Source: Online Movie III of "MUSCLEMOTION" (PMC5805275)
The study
The authors build an open-source ImageJ tool that measures contraction from changes in pixel intensity between video frames, and test it on heart muscle preparations ranging from single cells to whole hearts.

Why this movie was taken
It is the example of a two-dimensional culture, used to compare the tool with optical flow analysis. It shows a monolayer of cardiomyocytes differentiated from human pluripotent stem cells, in phase contrast, as one greyscale panel. There is no fluorescent marker; grey levels reflect optical contrast only. The methods give 25,000 to 40,000 cells per Matrigel-coated 10 mm glass coverslip, filmed 18 to 30 days after differentiation began. No drug is mentioned for this movie. The exact cell line, pacing, frame interval and scale are not given, and no clock or scale bar is visible in the frames supplied.

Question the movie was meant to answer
Where in the field do the cells move, and how does the speed of movement change over time?

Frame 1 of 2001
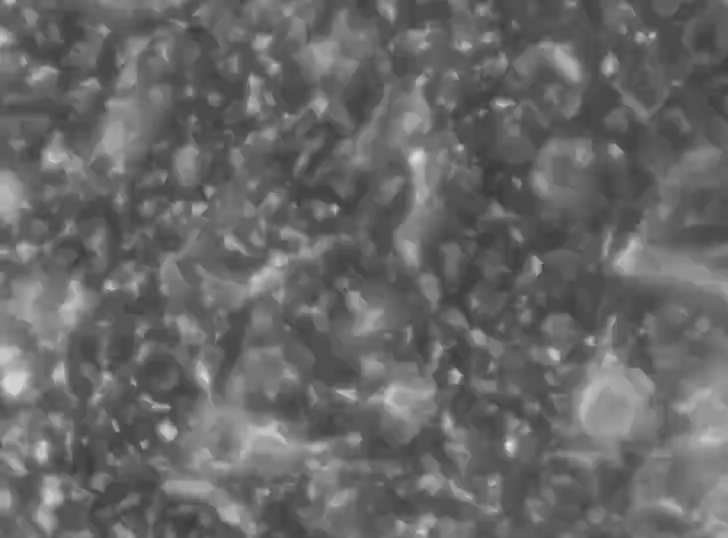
The system is a confluent sheet of human cardiomyocytes, grown from pluripotent stem cells and anchored to a Matrigel-coated coverslip. In such cells, generally, an action potential opens L-type calcium channels, the entering calcium triggers further release from a still immature sarcoplasmic reticulum, and calcium binding to troponin lets myosin pull on actin. Reuptake and extrusion of calcium then let the sarcomeres lengthen again. Gap junctions pass the excitation between neighbours and adhesions pass the force, so a well-coupled sheet tends to beat as one, while each patch moves according to its myofibril alignment, its attachment and the pull of its neighbours. The experiment asks where that shortening displaces the sheet and how fast, using the cells' own texture as the tracer.

Here the cells cover the whole field without an obvious gap. Dense refractile grains, probably organelles, lipid droplets and some debris, lie among smoother, thicker rounded or elongated bodies that may be nuclei or raised cells. No common cell axis stands out, which fits the disordered myofibrils typical of these immature cells, although phase contrast and heavy compression hide sarcomeres and most borders. One still cannot tell rest from contraction, nor whether the beat is spontaneous or paced; this frame serves only as the reference position.

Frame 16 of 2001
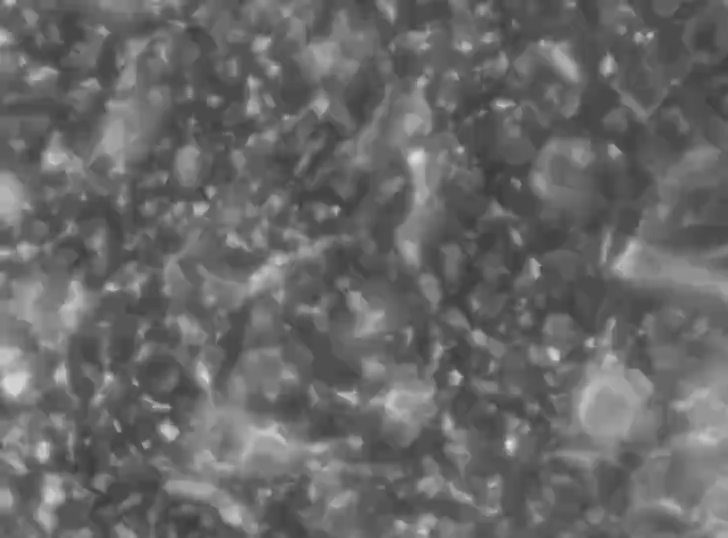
The sheet is mechanically quiet for most of these frames and then begins to contract at the very end. Through about frame 13 the rounded bodies, the elongated cells and the refractile grains keep their positions, and the slight changes in grain texture have no shared direction and look like compression. Between about frames 13 and 17 cells all over the field start to move within a few frames of one another, most clearly the thick rod-shaped cell at the field's side edge, which is drawn toward the large ringed cell.

The quiet stretch is probably the pause between beats, when cytosolic calcium is generally low and tropomyosin keeps most myosin from binding actin. The near-simultaneous start is what one expects if gap junctions carry an action potential through the sheet faster than the frames can resolve, so that calcium rises and cross-bridges form almost together. Neither voltage nor calcium is visible. The first frame becomes a plausible resting reference, to be confirmed if the cells return to it.

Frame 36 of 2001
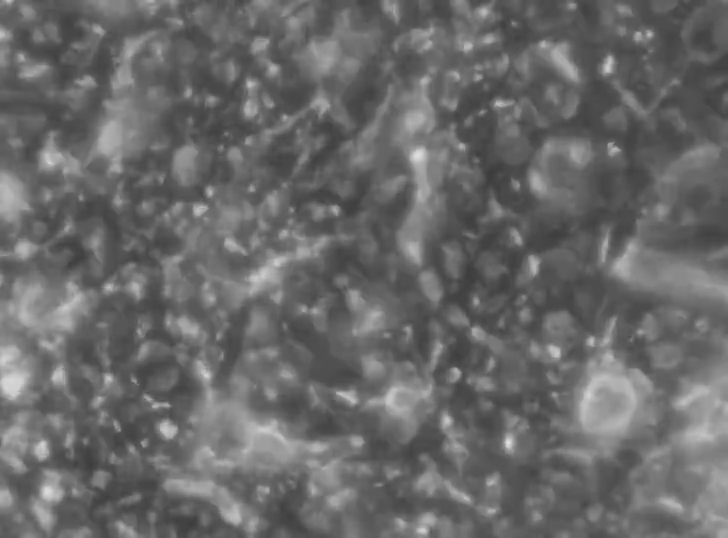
The sheet contracts and reaches its plateau. Most patches move in the first few frames after onset, then slow as they approach maximum displacement near frames 33 to 37. The rod-shaped cell at the side edge travels farthest, toward the ringed cell, while the ringed cell moves a little toward it, so the tissue between them shortens. On the opposite side the elongated body slides toward the field edge by about a sixth of its own width and its oval neighbour follows about half as far, so the gap between those two widens.

Some stretches of tissue therefore shorten while others are stretched, which is expected when a sheet pinned to a rigid coverslip contracts without changing its overall area. Cross-bridges probably pull hardest where calcium, myofibril alignment or adhesion favours them, and weaker or better-loaded neighbours are towed; displacement alone cannot say which cell is which. The ringed cell's rim also sharpens. That may be a change in its height or focus as it is squeezed, although the encoding is recovering detail over these same frames.

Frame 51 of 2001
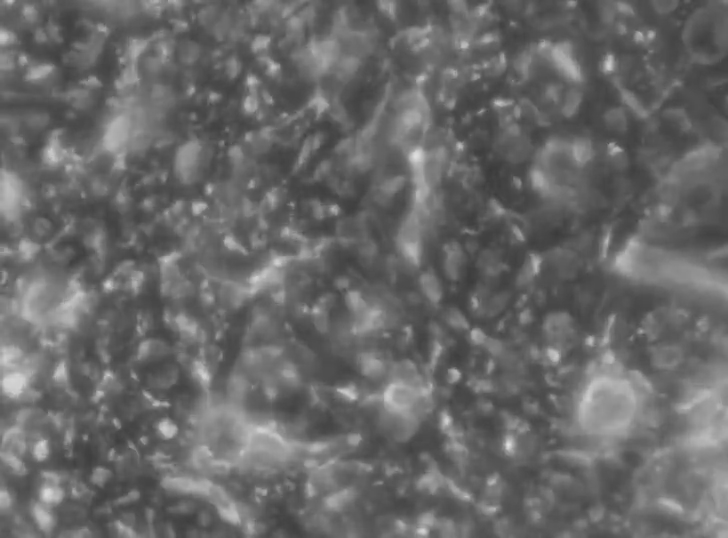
The sheet relaxes. Near frame 37 the cells are at full contraction, and from about frame 41 to 49 they move back quickly, so that by frame 51 the rod-shaped cell and the ringed cell are almost at their starting positions. The elongated body does more than return: it leaves its edgeward position, crosses its resting place between about frames 45 and 49, and now lies inward of it. The oval cell swings with it but less far inward, so the gap between them, widened in contraction, is now narrower than at rest.

Relaxation generally follows when calcium is pumped back into the sarcoplasmic reticulum or extruded and cross-bridges detach, letting stretched titin, matrix and neighbours pull the tissue back. The overshoot suggests that relaxation is not uniform. A neighbour that is still shortening could tow the elongated body past rest once its own side lets go, or elastic rebound could carry it there. In stem cell-derived monolayers on rigid surfaces, contraction begins together but then takes differing, often multiphasic courses from patch to patch although action potentials are alike [PMC9299844].

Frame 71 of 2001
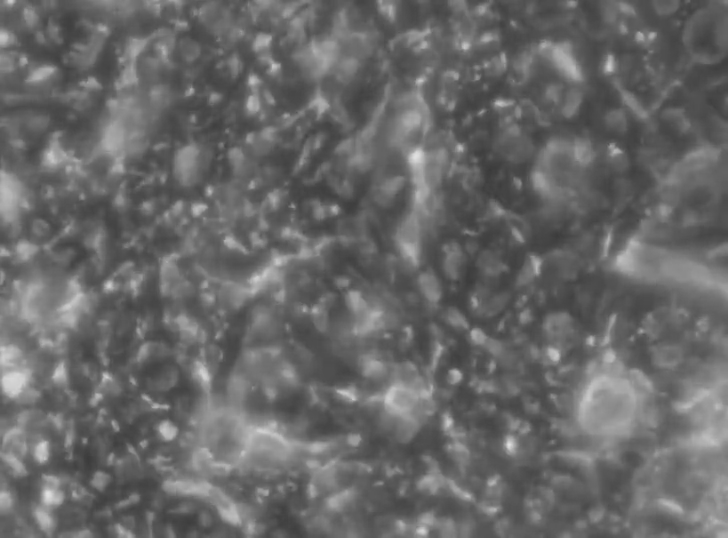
The sheet finishes relaxing and comes to rest. The elongated body slips back from its inward overshoot and its oval neighbour recoils with it, so the gap between them reopens to its resting width by about frame 65. The ringed cell and the rod-shaped cell settle a little earlier, by about frame 57, and from about frame 65 to 71 nothing moves.

The cells return close to where they were before the contraction, which supports reading the first frames as rest. One complete beat has therefore been seen, lasting roughly 45 to 50 frames from first movement to stillness. Its last part is slow compared with the rapid recoil just before. In comparable sheets relaxation also has a fast and a slow phase, and the slow one has been attributed to calcium extrusion by sodium-calcium exchange [PMC7511828]; here it could equally be passive elastic settling, since no calcium is visible.

A single beat cannot show a rhythm, nor whether the next action potential will arise spontaneously or from a stimulus.

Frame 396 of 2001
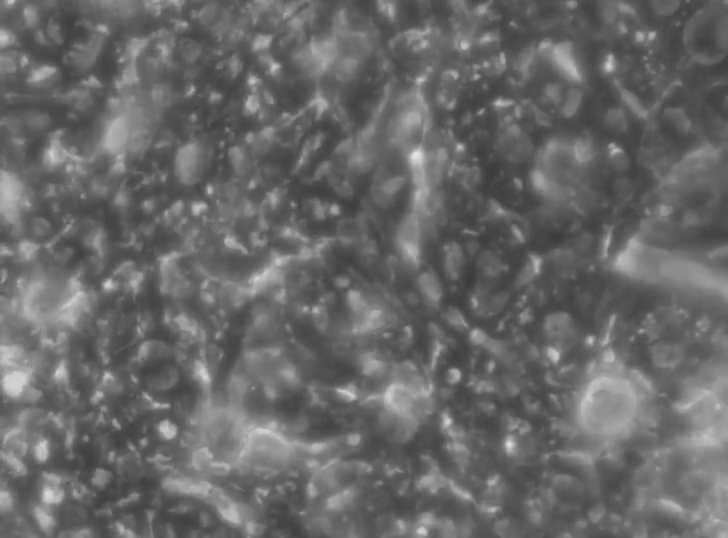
The sheet beats rhythmically. Five more contractions pass, about 68 to 69 frames apart and nearly equal in size, and each time the cells come back to the same arrangement, without detachment, lasting shortening or migration. Contraction and recoil therefore behave elastically, as expected when adhesions, matrix and titin return tissue to its resting length.

In the latest cycle the whole sheet starts to move near frame 357 to 361. The elongated body is drawn toward the field edge, is held there from about frame 377 to 385 at the height of the contraction, then swings inward past rest by frames 393 to 397 as the sheet relaxes. Frame 396 catches that overshoot, while the rod-shaped and ringed cells are already nearly back. The edgeward stay is thus the contracted state, not diastole.

Recurring action potentials and calcium transients, spontaneous or paced, would explain the rhythm. Cells across the field start almost together, which fits good electrical coupling. The ringed cell also moves toward the rod-shaped cell in each beat and its rim sharpens with the contraction, so this is probably a change in height or focus rather than compression alone.

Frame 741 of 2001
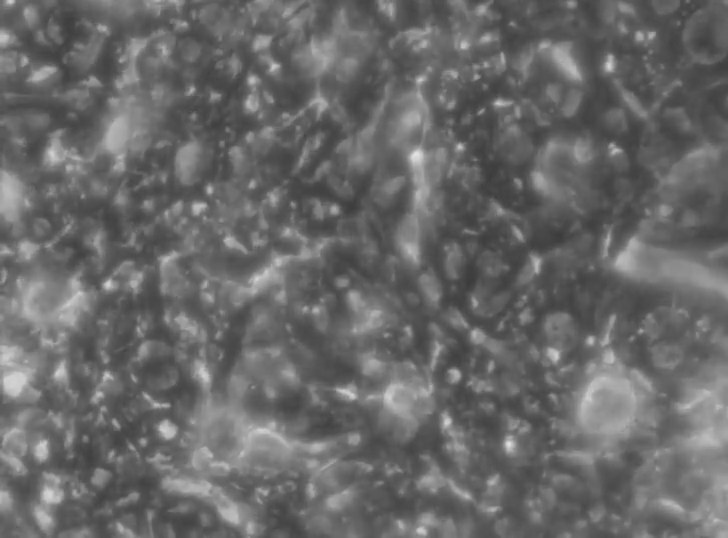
The sheet keeps beating steadily, with no sign of run-down or remodelling. Five further contractions pass at the same interval of about 69 frames and with nearly the same displacement, and between them the elongated body, its oval neighbour, the ringed cell and the grains return to the same places. That is what elastic recoil and intact adhesions would give.

In the latest cycle the sheet is still until about frame 701. The elongated body is then drawn toward the field edge, stays there from about frame 717 to 729 while the rest of the sheet is also at its greatest displacement, and swings inward past rest at 737 to 741 as the sheet relaxes. The oval cell goes about half as far edgeward but recoils almost as strongly.

The long edgeward stay therefore belongs to systole, when calcium is probably high and cross-bridges hold tension, and the inward excursion belongs to relaxation. A sequence that repeats in the same order each beat points to a fixed mechanical layout of stronger, weaker and better-anchored neighbours rather than to chance. It cannot show whether beating is paced or spontaneous, or whether the body contracts or is towed.

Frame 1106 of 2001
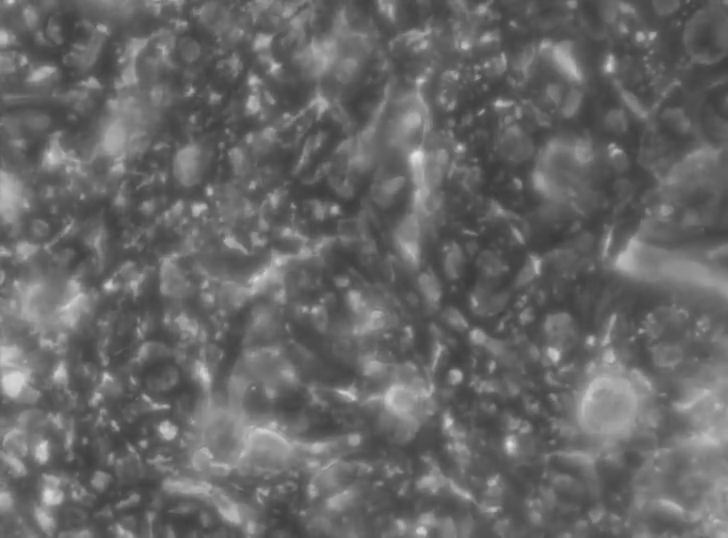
The sheet keeps beating with little lasting change, and this frame finds it at rest. Five more contractions have passed at about the same interval and size. The oval cell, the ringed cell and the surrounding grains have returned to their places, and the elongated body sits closer to the field edge than at frame 741 only because that frame caught it at its inward overshoot.

In the latest cycle the contraction starts near frame 1045. The elongated body is at its edgeward extreme at about frames 1065 to 1073, when the rest of the sheet is also fully displaced. It swings inward past rest at about 1081 to 1085, together with the oval cell and nearby grains, and is back by about 1097. The sheet is then still through 1106.

The inward swing comes while the sheet as a whole is letting go, so it is not the twitch itself. Cross-bridges probably detach sooner in one part of the patch than in another, and the part still under tension, or elastic rebound, briefly pulls the tissue the other way. The stillness at the end fits diastole, with calcium cleared and the next action potential awaited.

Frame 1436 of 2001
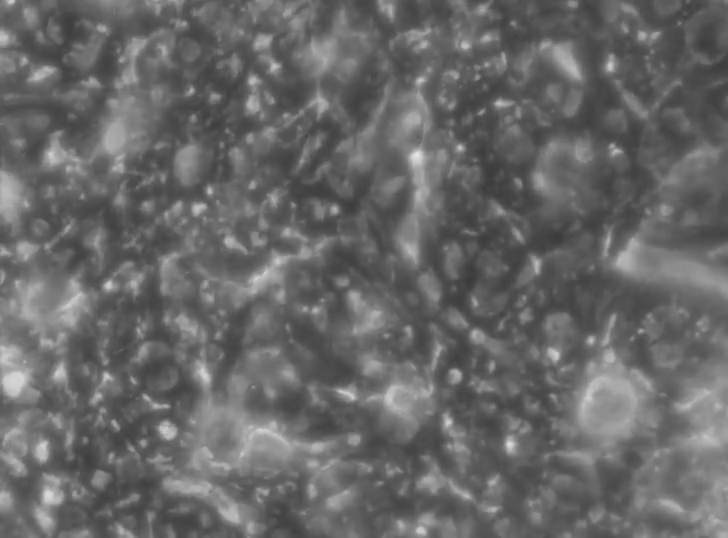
The sheet is still beating from an unchanged resting state. Five more contractions have passed, and the elongated body, the oval cell, the ringed cell and the grains lie almost where they did at frame 1106, so these beats have left no measurable shortening, tearing or creep.

In the latest cycle the sheet starts to move near frame 1389, and by 1401 the contraction is well under way. The elongated body reaches the field-edge side of its resting place at about frames 1409 to 1417, when the sheet is most displaced. It lies inward of rest at 1425 to 1429 as the sheet relaxes and is nearly back by 1436. The oval cell follows about half as far toward the edge and then recoils almost as much.

Rest thus lies between two extremes, one in contraction and one in relaxation. Unequal pulls from linked neighbours whose myofibrils relax at different times, or elastic overshoot, could give the second. The elongated body is not alone in this: over half of the patches that move clearly in both phases are displaced in opposing directions early and late in a beat. Which cells generate the force remains unclear.

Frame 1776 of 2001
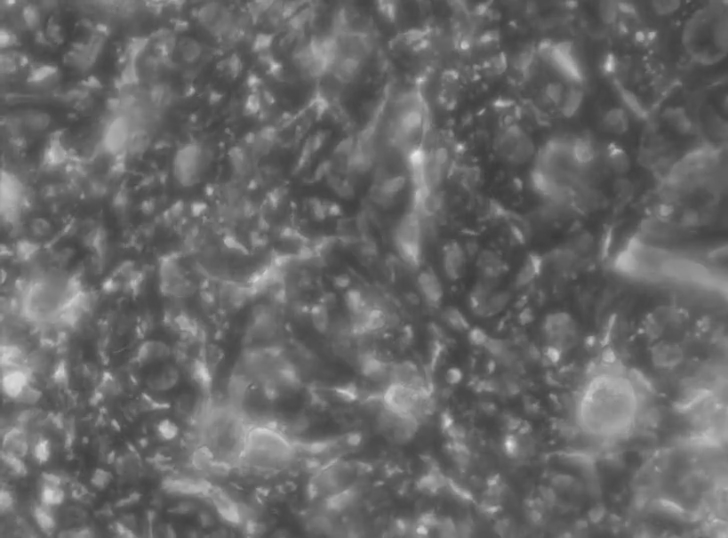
The sheet is still beating, and it has changed little since frame 1436. Five more contractions have passed at the same interval and size, and the ringed cell, the elongated body, the oval cell and the grains between them keep their neighbours, so nothing suggests detachment, remodelling or lasting shortening.

In the latest cycle the sheet is still until about frame 1733 and contracting by 1745. The elongated body slips toward the field edge, farthest at about 1757, crosses inward by about 1769 and is still inward, though returning, at 1776. The narrow gap to the oval cell therefore reflects the relaxation phase. The order edgeward in contraction, inward in relaxation is the same as in earlier beats. Linked patches may relax at slightly different times, or one pull may be followed by elastic rebound; calcium timing and force are not visible.

The ringed cell's rim sharpens near 1757 and softens afterwards. The same sharpening comes at the height of every contraction, together with a small shift toward the rod-shaped cell, so the cell is mechanically engaged and probably changes height or focus. Whether it shortens itself or is squeezed and pulled by neighbours cannot be told.

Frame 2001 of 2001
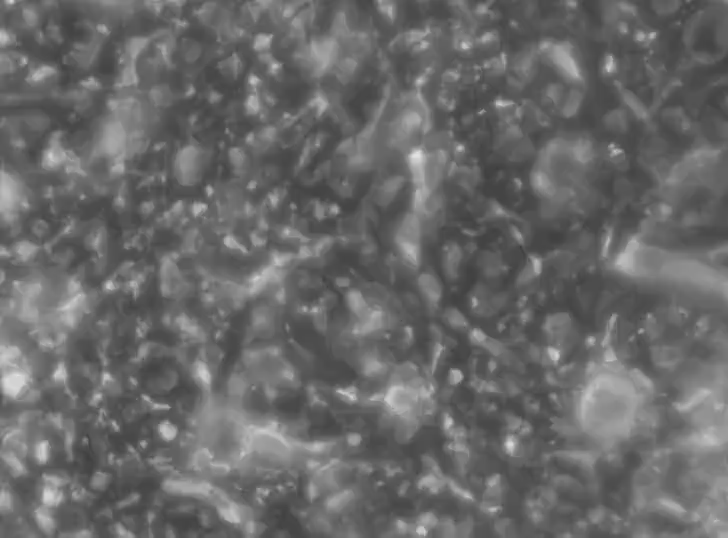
The sheet is still beating at the end of the recording, and finishes it at rest after three more contractions. In the last of them the sheet as a whole starts to move near frame 1941. The elongated body is near rest until about 1949, slips toward the field edge and is held there from about 1957 to 1969, swings inward past rest at about 1977 to 1981, and is back by about 1989. The oval cell goes about half as far toward the edge, so the gap between them widens in contraction, narrows in relaxation, then recovers.

The elongated body thus moves late relative to its surroundings and overshoots as they relax, which fits unequal, staggered pulls in linked tissue, although elastic rebound could supply the inward half. In stem cell-derived monolayers on rigid supports such multiphasic motion occurs even where action potentials are uniform, and has been explained by cell-to-cell differences in force and adhesion [PMC9299844].

The neighbours keep their arrangement, with no lasting shortening or detachment; the grains' lost texture at 2001 is compression. Calcium clearance and elastic recoil probably restore resting length, but nothing here identifies the pacemaker.

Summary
The sheet of human stem cell-derived cardiomyocytes beat regularly throughout, and its cells returned to the same resting arrangement each time. It made 29 contractions about 69 frames apart, with the interval varying by only about half a frame and the size of the excursion by about 3%, and with almost no lasting drift.

Each beat ran the same course. Cells all over the field started to move within a few frames of one another, slowed to a plateau about 20 frames later, relaxed quickly and then settled, for about 45 to 50 frames of movement and about 20 of rest. The first beat began near frame 13 to 17, stood at its plateau at frame 36, was relaxing at frame 51 and had ended by frame 65.

Recurring action potentials and calcium transients probably drive myosin to shorten myofibrils. Calcium removal and elastic recoil then restore length. Neither electrical activity nor calcium is visible, and passive towing cannot be separated from active shortening.

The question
The movie answers this well in relative terms. Movement is nearly field-wide but uneven. The largest excursions are in the rod-shaped cell at one side edge and in a patch near an upper corner; the elongated body is intermediate, and the ringed cell moves least of these, by about 4% of its diameter. Directions differ from place to place: the rod-shaped cell and the ringed cell draw together while the gap between the elongated body and the oval cell widens. Local shortening and stretching nearly cancel over the field. Frames 405–489 hold one complete beat.

Speed has two peaks per beat, a sharp one as contraction starts and a broader one in relaxation about 32 frames later, of similar height, with a dip at the plateau and near zero in diastole. Speeds in real units cannot be given, because frame interval and scale are unknown.

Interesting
First, beat interval and excursion size stay nearly constant over 29 cycles. This could mean external pacing or a stable, well-coupled pacemaker. I am confident of the regularity, not the cause. Stimulus records, or filming with pacing off and then with a blocker of the pacemaker current, would help.

Second, the cells start together but do not move alike afterwards. The elongated body goes edgeward in contraction and overshoots inward in relaxation, and in a beat mapped across the field over half of the patches that move clearly both early and late are displaced in opposing directions. Monolayers on rigid surfaces show the same multiphasic motion despite uniform action potentials, attributed to differing force and adhesion between cells [PMC9299844]. I am confident of the order and unsure of the mechanism. Filming the same cells on a soft gel would test the role of the rigid support; simultaneous calcium imaging would show whether activation is staggered.

Third, the ringed cell shifts toward its rod-shaped neighbour and its rim sharpens in each beat. It is probably changing height or focus, either by shortening itself or by being squeezed; it could be a cardiomyocyte or a towed non-myocyte. I am confident of the recurrence, but not of its identity. Troponin staining after filming, side-view imaging and traction force microscopy could distinguish these.

